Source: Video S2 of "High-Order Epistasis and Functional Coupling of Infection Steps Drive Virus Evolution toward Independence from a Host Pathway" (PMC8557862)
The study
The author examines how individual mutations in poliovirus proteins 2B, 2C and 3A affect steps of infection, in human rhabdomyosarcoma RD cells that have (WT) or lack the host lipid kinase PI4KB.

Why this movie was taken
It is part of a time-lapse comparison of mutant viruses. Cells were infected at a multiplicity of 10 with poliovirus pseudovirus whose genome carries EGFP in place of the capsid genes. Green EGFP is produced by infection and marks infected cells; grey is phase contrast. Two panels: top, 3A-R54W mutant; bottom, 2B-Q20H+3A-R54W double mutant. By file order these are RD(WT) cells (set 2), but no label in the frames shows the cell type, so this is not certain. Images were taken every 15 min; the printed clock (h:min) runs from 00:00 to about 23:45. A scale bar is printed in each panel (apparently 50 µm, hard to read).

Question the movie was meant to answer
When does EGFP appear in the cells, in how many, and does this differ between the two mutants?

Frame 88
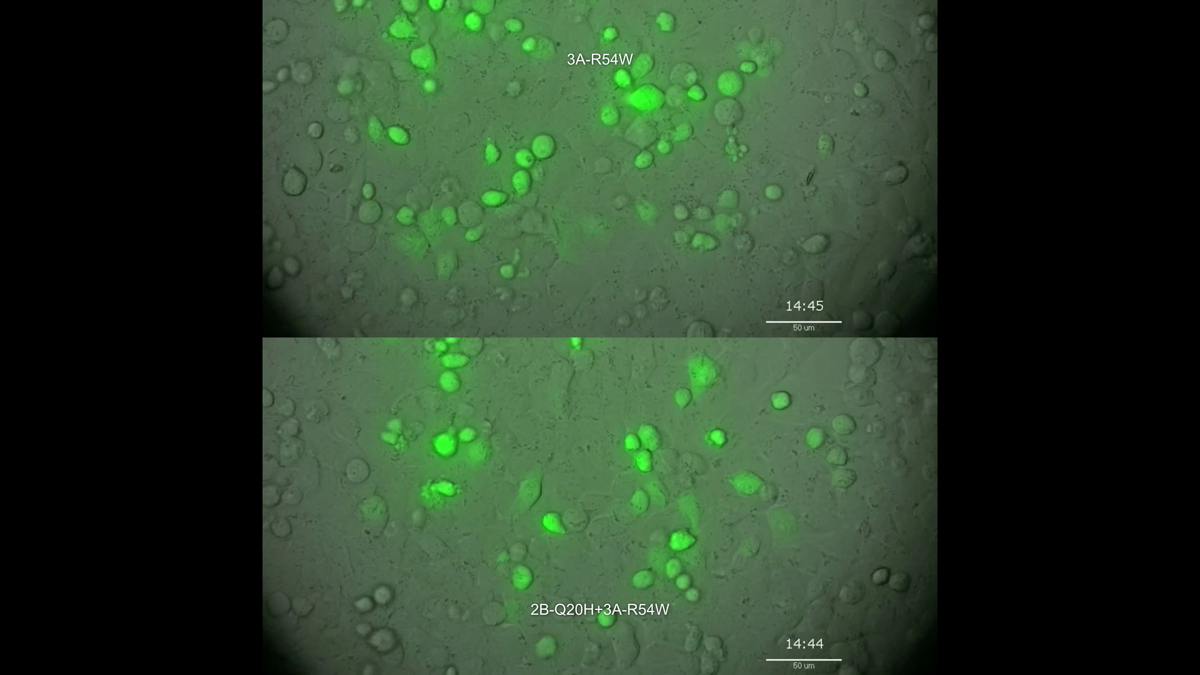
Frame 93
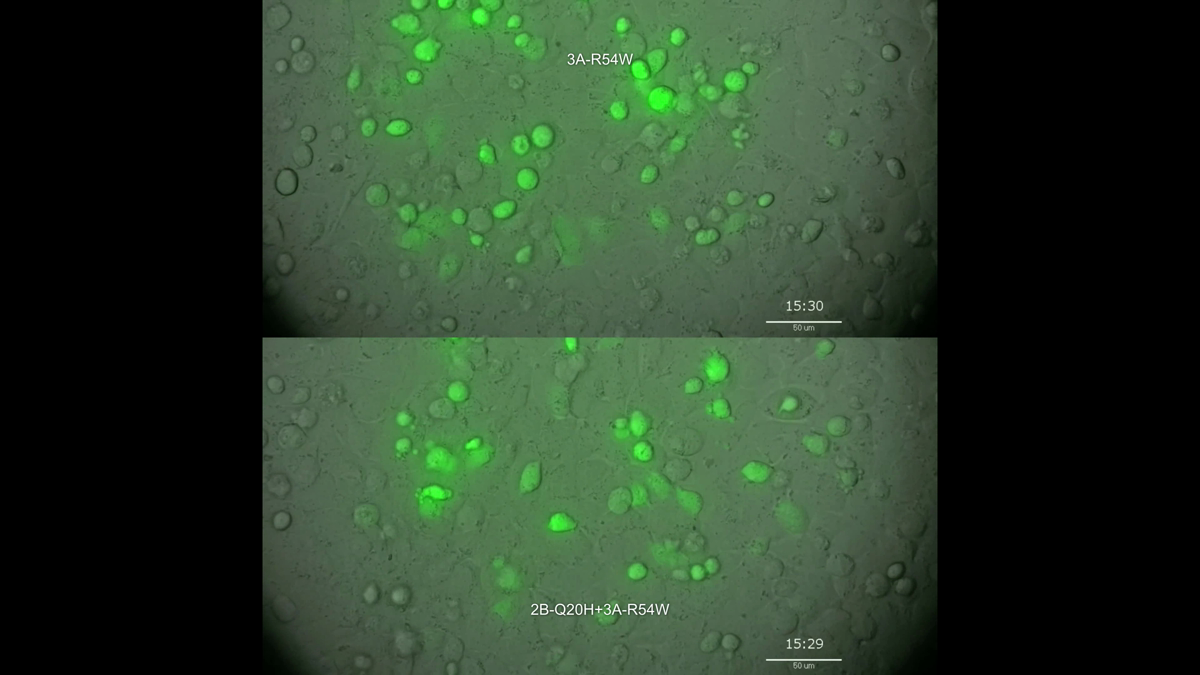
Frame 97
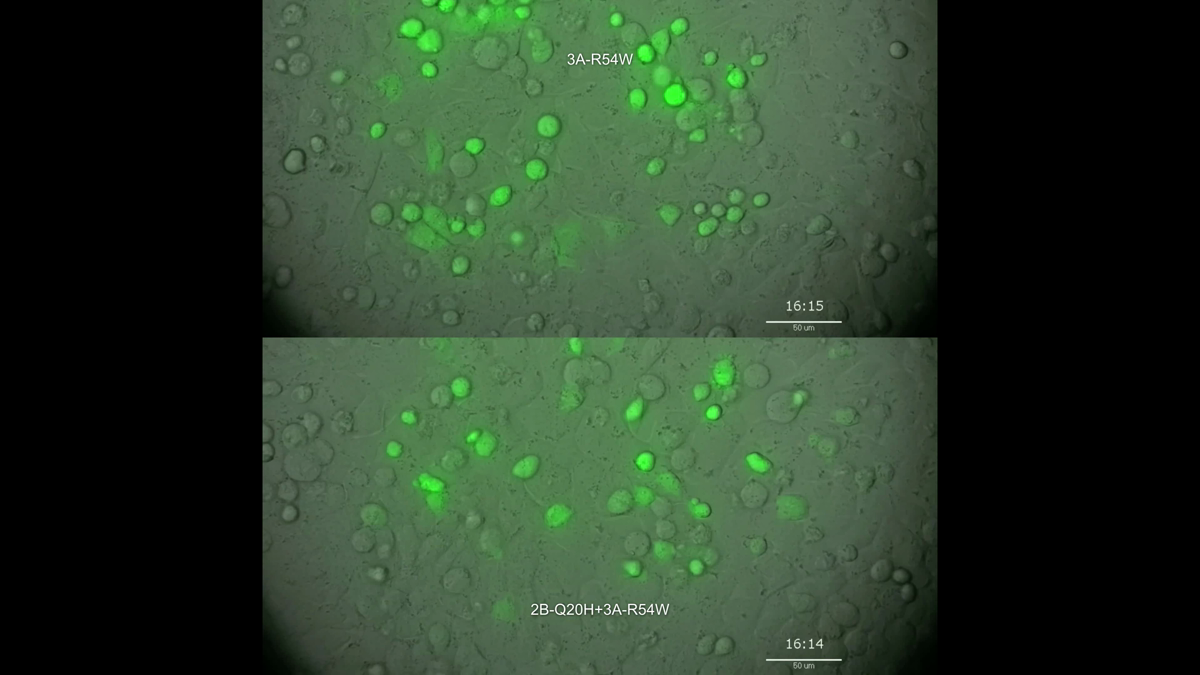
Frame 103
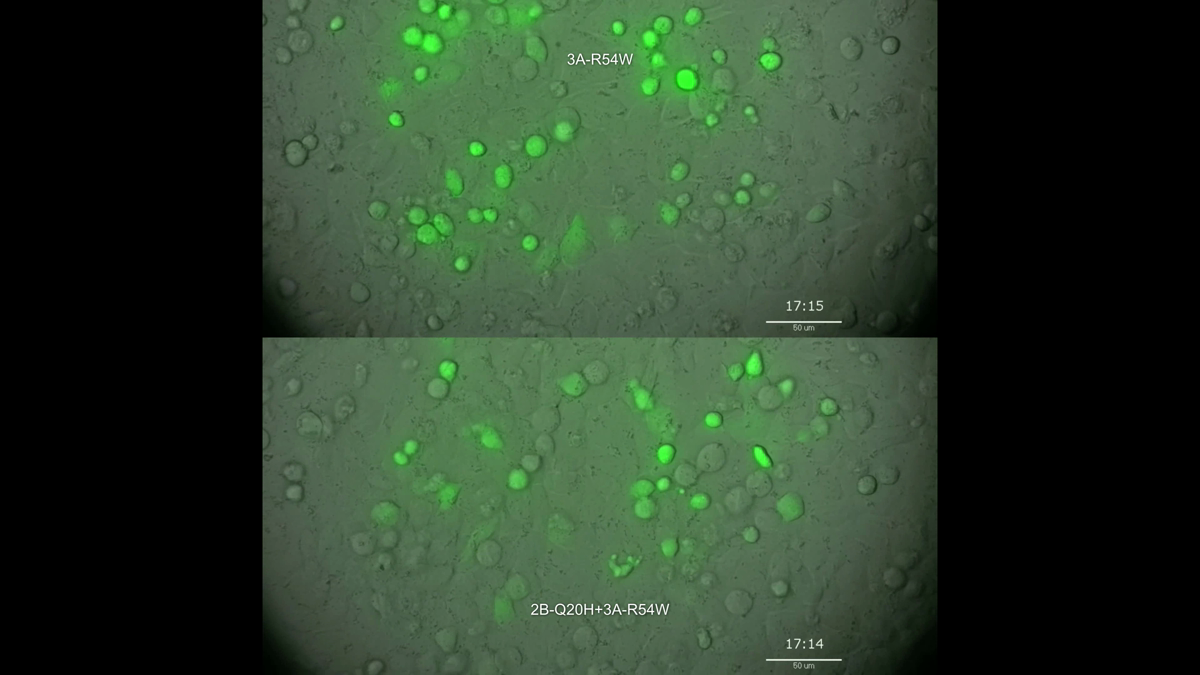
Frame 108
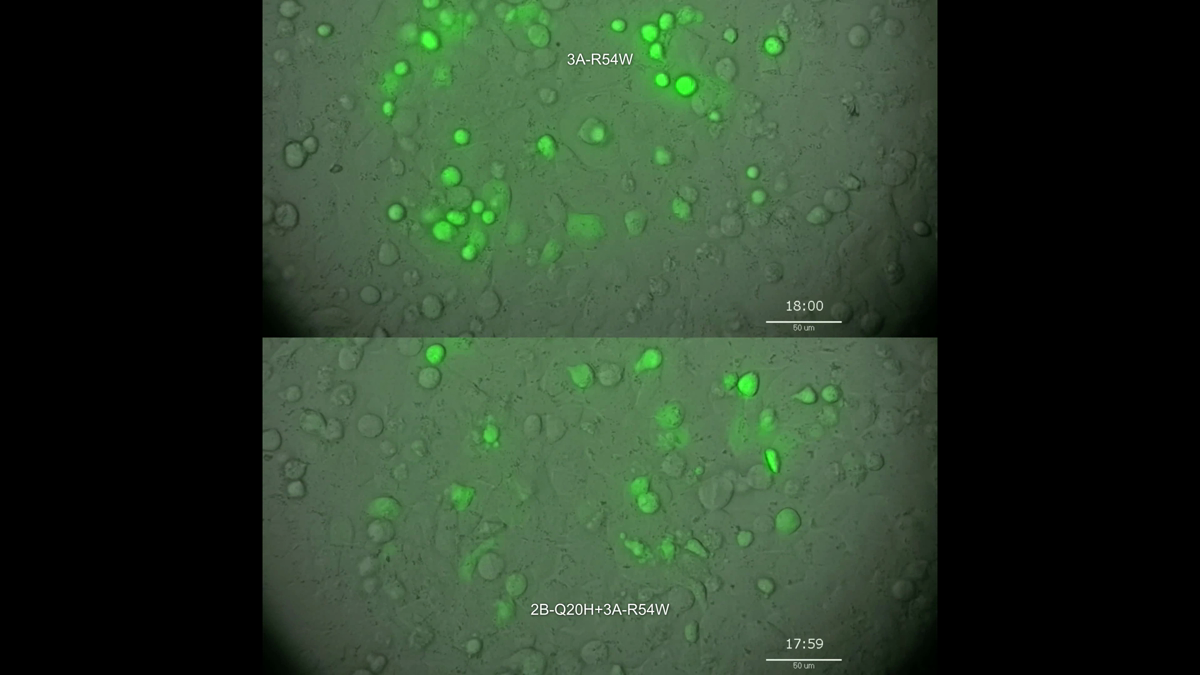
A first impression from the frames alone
Double-mutant field loses its EGFP cells about three hours earlier despite the same EGFP onset. Seen: both mutants first show EGFP near four hours. The double-mutant EGFP-positive share of the field falls from about 37% near 15:00 to about 16% near 18:45, while 3A-R54W still holds 37-38% at 18:00 and declines later. Many double-mutant losses are abrupt and leave pale remnants. Known: enterovirus 2B can permeabilise membranes. Inference: 2B-Q20H could shorten the time from expression to membrane failure without changing onset, a phenotype that scoring EGFP appearance would miss. Chance death of a few bright cells, detachment or glow in one field could also explain it.

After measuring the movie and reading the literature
Earlier green fading, no shorter cell life found
In one field of view the green area does shrink earlier with the double-mutant poliovirus, but tracked cells (92 against 102 tracks) stay green about as long with either virus and the paper's dye test does not show earlier membrane failure, so a mutation effect is not established and chance in a single field is the likeliest reason.

The test that would settle this, replicate fields of the same two viruses in wild-type cells with a membrane dye, cannot be run from these files. The tests that can be run do not support the first reader's explanation.

Cells infected with these reporters turn green, round up and often lose their green abruptly. The reader saw the double-mutant field (2B-Q20H+3A-R54W) empty earlier than the 3A-R54W field and proposed faster membrane failure.

The area change is there, in one field each. Both turn green at 4.5 h. From 15 to 18.75 h the double-mutant area falls from 12.6% to 5.4%, 3A-R54W from 16.8% to 12.6%. The fall is spread over the field, and removing the five brightest cells barely narrows the gap, so I withdraw the idea that a few bright cells cause it. Later the double mutant recovers and ends greener (6.9% against 4.5%), as new cells turn green.

Area is not lifetime. Across 102 and 92 tracks, median green durations are 7.0 h for 3A-R54W and 6.5 h for the double mutant (z -0.3); with possible track breaks censored, both are 7.75 h. A 3 h shortening would always have been detected, 2 h in 90% of simulations, 1 h in only 37%. Of cells green at 14.75 h, 23/44 and 14/35 remain at 18 h (p=0.36). Losses from 15 to 18.75 h are 26 and 24, gains 17 and 12. Abrupt losses are 10/25 and 15/24 in that window (p=0.16), 33/73 and 28/58 overall. Several of these lean towards the reader's view, and the intensity bootstrap is borderline; none is decisive.

The pattern repeats in 0 of 3 other movies. The same pair in PI4KB-lacking cells shows no fall in that window; the Q20H-containing triple mutant in wild-type cells lasts no less long than 3A-R54W.

The paper's dye assay at 16 h in wild-type cells gives about 35% compromised infected cells for the double mutant and 42% for 3A-R54W, though at lower multiplicity and before most of the gap. Fig 3 plots the decline: a slight early dip for the double mutant at 19-20 h, then overlap. Timing lysis by GFP loss is established (PMC8100109).

Verdict: the dip is real in this field; a three-hour mutant effect on cell life is not supported. Sampling in one field is likeliest, a more synchronous wave possible, an hour's earlier lysis not excluded. The cause is untested.

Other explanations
1) 2B-Q20H modestly speeds membrane failure (about 15%). For: area drop, more abrupt losses in the window (15/24 against 10/25, p=0.16), small Fig 3 dip. Against: log-rank null twice, abrupt share equal overall, SYTOX not higher at 16 h (but that precedes most of the gap and used MOI 0.5), triple mutant in S1 lasting no less long.
2) A more synchronous first wave with fewer late infections and normal lifespan (about 20%). For: area peaks 1.75 h earlier, fewer gains 15-18.75 h (12 against 17), older cells at 14.75 h (median age 4.75 h, 35 cells, against 3.75 h, 44 cells), later recovery. Against: Fig 3 finds no kinetic difference; 13 new tracks start at 20-22 h.
3) A few very bright cells and their glow: tested and largely rejected.
4) Drift, floating away, bleaching or display change (about 5% together). Zero shift measured, but fixed dust may lock registration; edge-ending tracks are 11 and 9; crops show collapse in place; the panel brightens again later.

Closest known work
Nearest: PMC8557862 (opened; source). Same mutants and reporter; infected-cell decline is plotted and membrane integrity measured directly. Its 16 h dye result in RD(WT) cells does not show more membrane failure with Q20H+R54W (MOI 0.5, not 10). Left as new: only the per-cell durations, which are null, and a larger area drop in one field.
PMC8100109 (opened in passages): single-cell GFP-poliovirus time-lapses; a fall of GFP is used to time lysis. Same readout; differs in virus, HeLa S3 cells and no 2B mutants in the passages read.
PMC4155101 (abstract only): enterovirus 2B as viroporin raising plasma-membrane permeability; nothing on Q20H timing in the abstract.

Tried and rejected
Few-bright-cells explanation: removing the top 3 or 5 cells narrows the gap little (ratios 0.98 against 0.63, 1.05 against 0.71), and the fall is spread over the field. Several area thresholds: direction stable, percentages not. Survival tests on all, early-onset and cleaned tracks: null. Survival of cells green at 14.75 h: null, lower for the double mutant at each time from 16 to 20 h. Bootstrap: intensity borderline, number null. Abrupt share: p=0.16 in window, 0.86 overall. Limits: automatic tracking; strips show swaps and breaks in crowds, possible fragments 8 against 13.

